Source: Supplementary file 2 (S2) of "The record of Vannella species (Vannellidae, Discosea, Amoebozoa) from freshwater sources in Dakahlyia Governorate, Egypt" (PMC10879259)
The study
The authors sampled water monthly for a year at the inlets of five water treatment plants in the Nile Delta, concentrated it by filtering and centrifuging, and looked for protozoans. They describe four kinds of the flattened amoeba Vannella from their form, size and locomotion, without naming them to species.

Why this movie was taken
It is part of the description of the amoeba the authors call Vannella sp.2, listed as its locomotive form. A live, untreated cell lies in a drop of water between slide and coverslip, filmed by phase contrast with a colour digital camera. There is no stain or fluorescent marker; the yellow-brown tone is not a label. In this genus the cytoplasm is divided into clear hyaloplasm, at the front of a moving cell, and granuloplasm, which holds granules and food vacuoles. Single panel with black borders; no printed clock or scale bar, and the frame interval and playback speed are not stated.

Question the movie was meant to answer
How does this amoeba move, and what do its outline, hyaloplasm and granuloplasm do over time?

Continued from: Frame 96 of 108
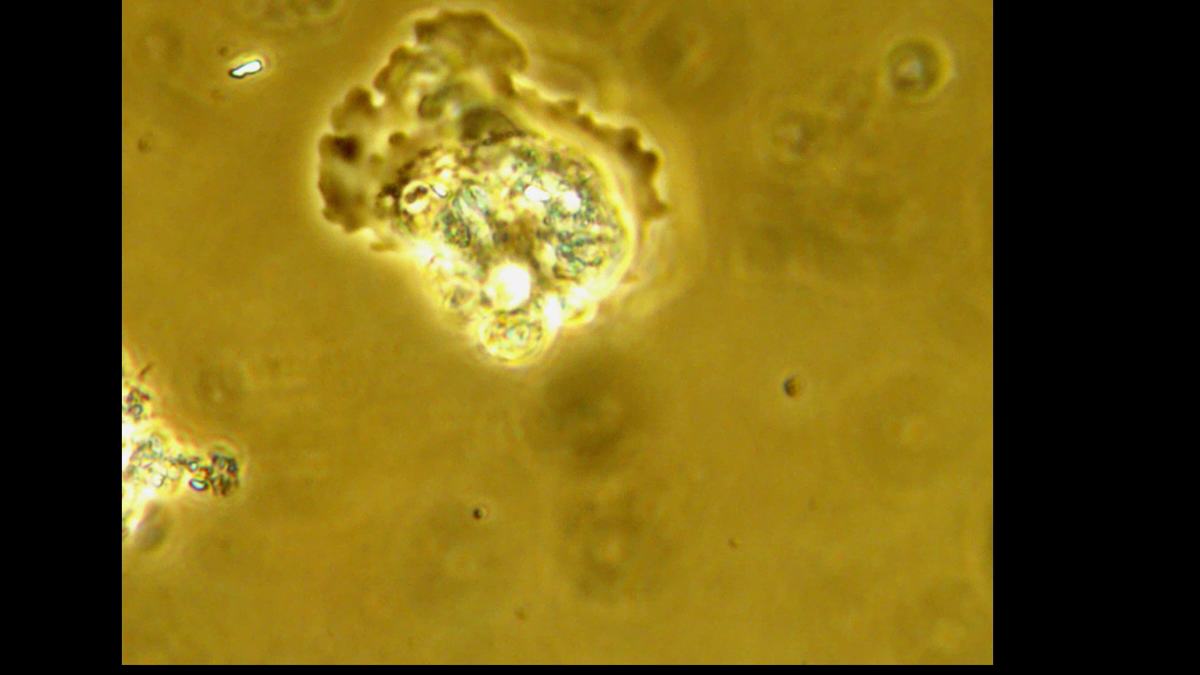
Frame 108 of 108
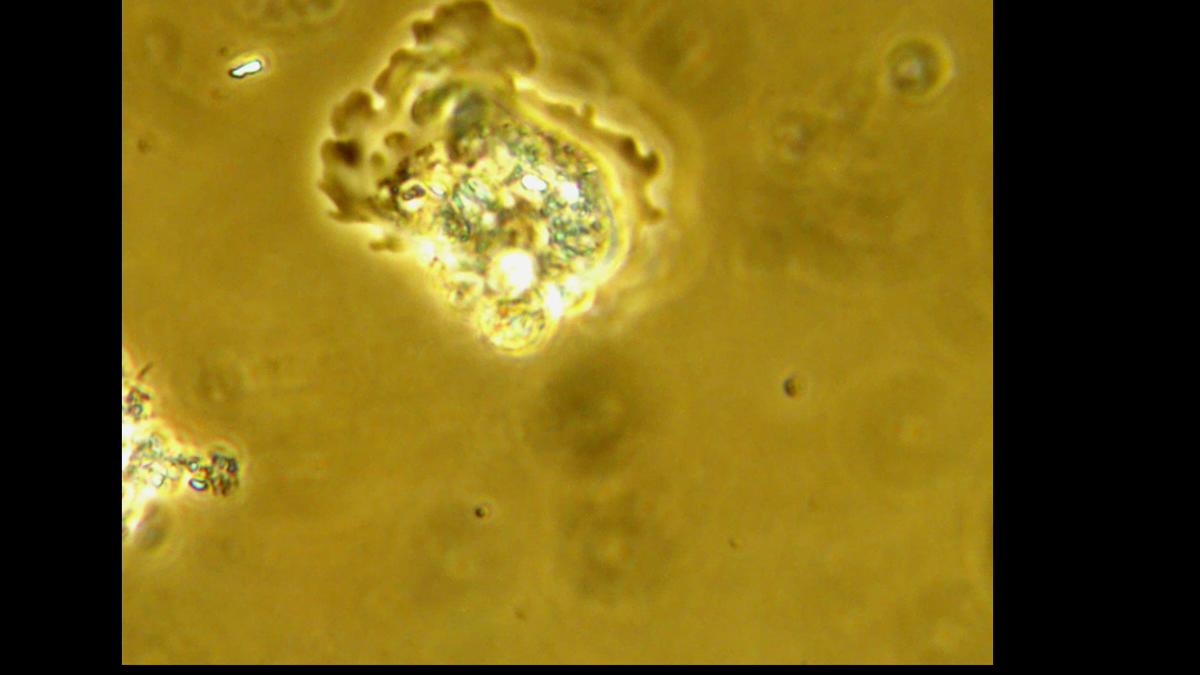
The amoeba is moving its granuloplasm into the clear bulge that formed at its front. The bulge first persists as a smooth cap, then granules advance into its base and side, leaving only a narrow clear remnant beside the particle cluster. This supports forward-pushed cytoplasm over engulfed particles as the explanation for the bulge. Contraction of the rear cortex probably supplies the pressure, with a locally weakened cortex giving way and granules following once the barrier loosens.

The hyaloplasm keeps extending in the same direction as the broad front lobe advances slightly to the edge of view. It also extends elsewhere: the faint, out-of-focus outline beyond the opposite flank and adjoining front spreads farther and becomes scalloped, while the in-focus margin inside it thins to a few dark remnants. A scalloped edge looks like a real sheet more than a halo, so the cell is probably exchanging sheet on the glass for sheet above it. The old shoulder lobe stays deeply notched and loses sheet along its rear edge, leaving a small nub that probably marks a remaining attachment.

The tail draws up, carrying the round rear body, which has stopped growing measurably and is not seen to discharge. A ring with a dark centre becomes distinct within the granules; it could be the nucleus with its nucleolus, or a food vacuole.

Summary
This Vannella crawls as a thin, clear hyaloplasm sheet carrying a thicker granuloplasm. By analogy with other amoebae, actin assembly probably extends the sheet, adhesions hold it and actomyosin contraction draws up the rear; none of these molecules is visible here.

In frames 1-23 front and rear advance nearly together, keeping the fan's shape. A rear vacuole probably discharges between frames 22 and 23 without stopping movement; a new round body appears near its place by frame 57 and widens until frame 96, probably the same contractile vacuole system refilling. By frame 31 the rear advances faster than the front, so the clear crescent narrows and its margin becomes toothed. Flank lobes hold to the glass, then release: first on the particle-cluster side by frame 40, then on both sides by frame 53.

Protrusion becomes local: a shoulder lobe grows in frames 44-74, then stalls. A second lobe beyond the cluster, distinct by frame 70, leads from about frame 79. The granuloplasm advances mainly straight ahead, and granules enter a clear frontal bulge by frame 104. From about frame 83 a faint, out-of-focus outline spreads beyond the opposite flank and front, probably hyaloplasm lifted off the glass. The cell ends with a compact body, its in-focus sheet reduced to uneven lobes.

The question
The movie answers partly. The amoeba moves by advancing a broad clear sheet with its granular body behind, best shown in frames 1-23. The outline changes from a smooth-fronted fan to a scalloped, narrowing one (31-53), then to an irregular, lobed shape (83-108). In-focus hyaloplasm shrinks and shifts between lobes; granuloplasm stays largely coherent and closes up on the front.

Steady locomotion is therefore brief, and much of the record shows a cell reorganising after its front overlapped the particles. The file holds only 25 distinct camera images, each repeated about four times, with no time or scale, so speed and the duration of fast events cannot be given. Phase contrast cannot establish forces or adhesions, and one cell cannot show what is typical.

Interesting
First, flank teeth stay put while neighbouring margin retracts, then vanish (31-96). They may be adhesions under tension; moderately sure. Interference reflection microscopy would show whether they are close contacts, and laser cutting whether they recoil.

Second, a smooth clear bulge forms at the granuloplasm's front by frame 96, and granules enter its base by 104. Pressure may drive cytoplasm through a weakened cortex, as in blebs; low to moderate confidence, because the particle cluster overlaps it. Live actin labelling, focal stacks and mild myosin inhibition would test this.

Third, the front stalls, protrusion splits and sheet seems to lift from the glass after the cell overlaps the particles (31-108). Contact could redirect actin assembly, but the cluster is blurred and may lie at another height; light, coverslip pressure or spontaneous change could do the same. Low confidence. Many cells should be filmed with and without beads or bacteria, at low light and fixed chamber depth, with focal stacks, scoring where new lobes arise.

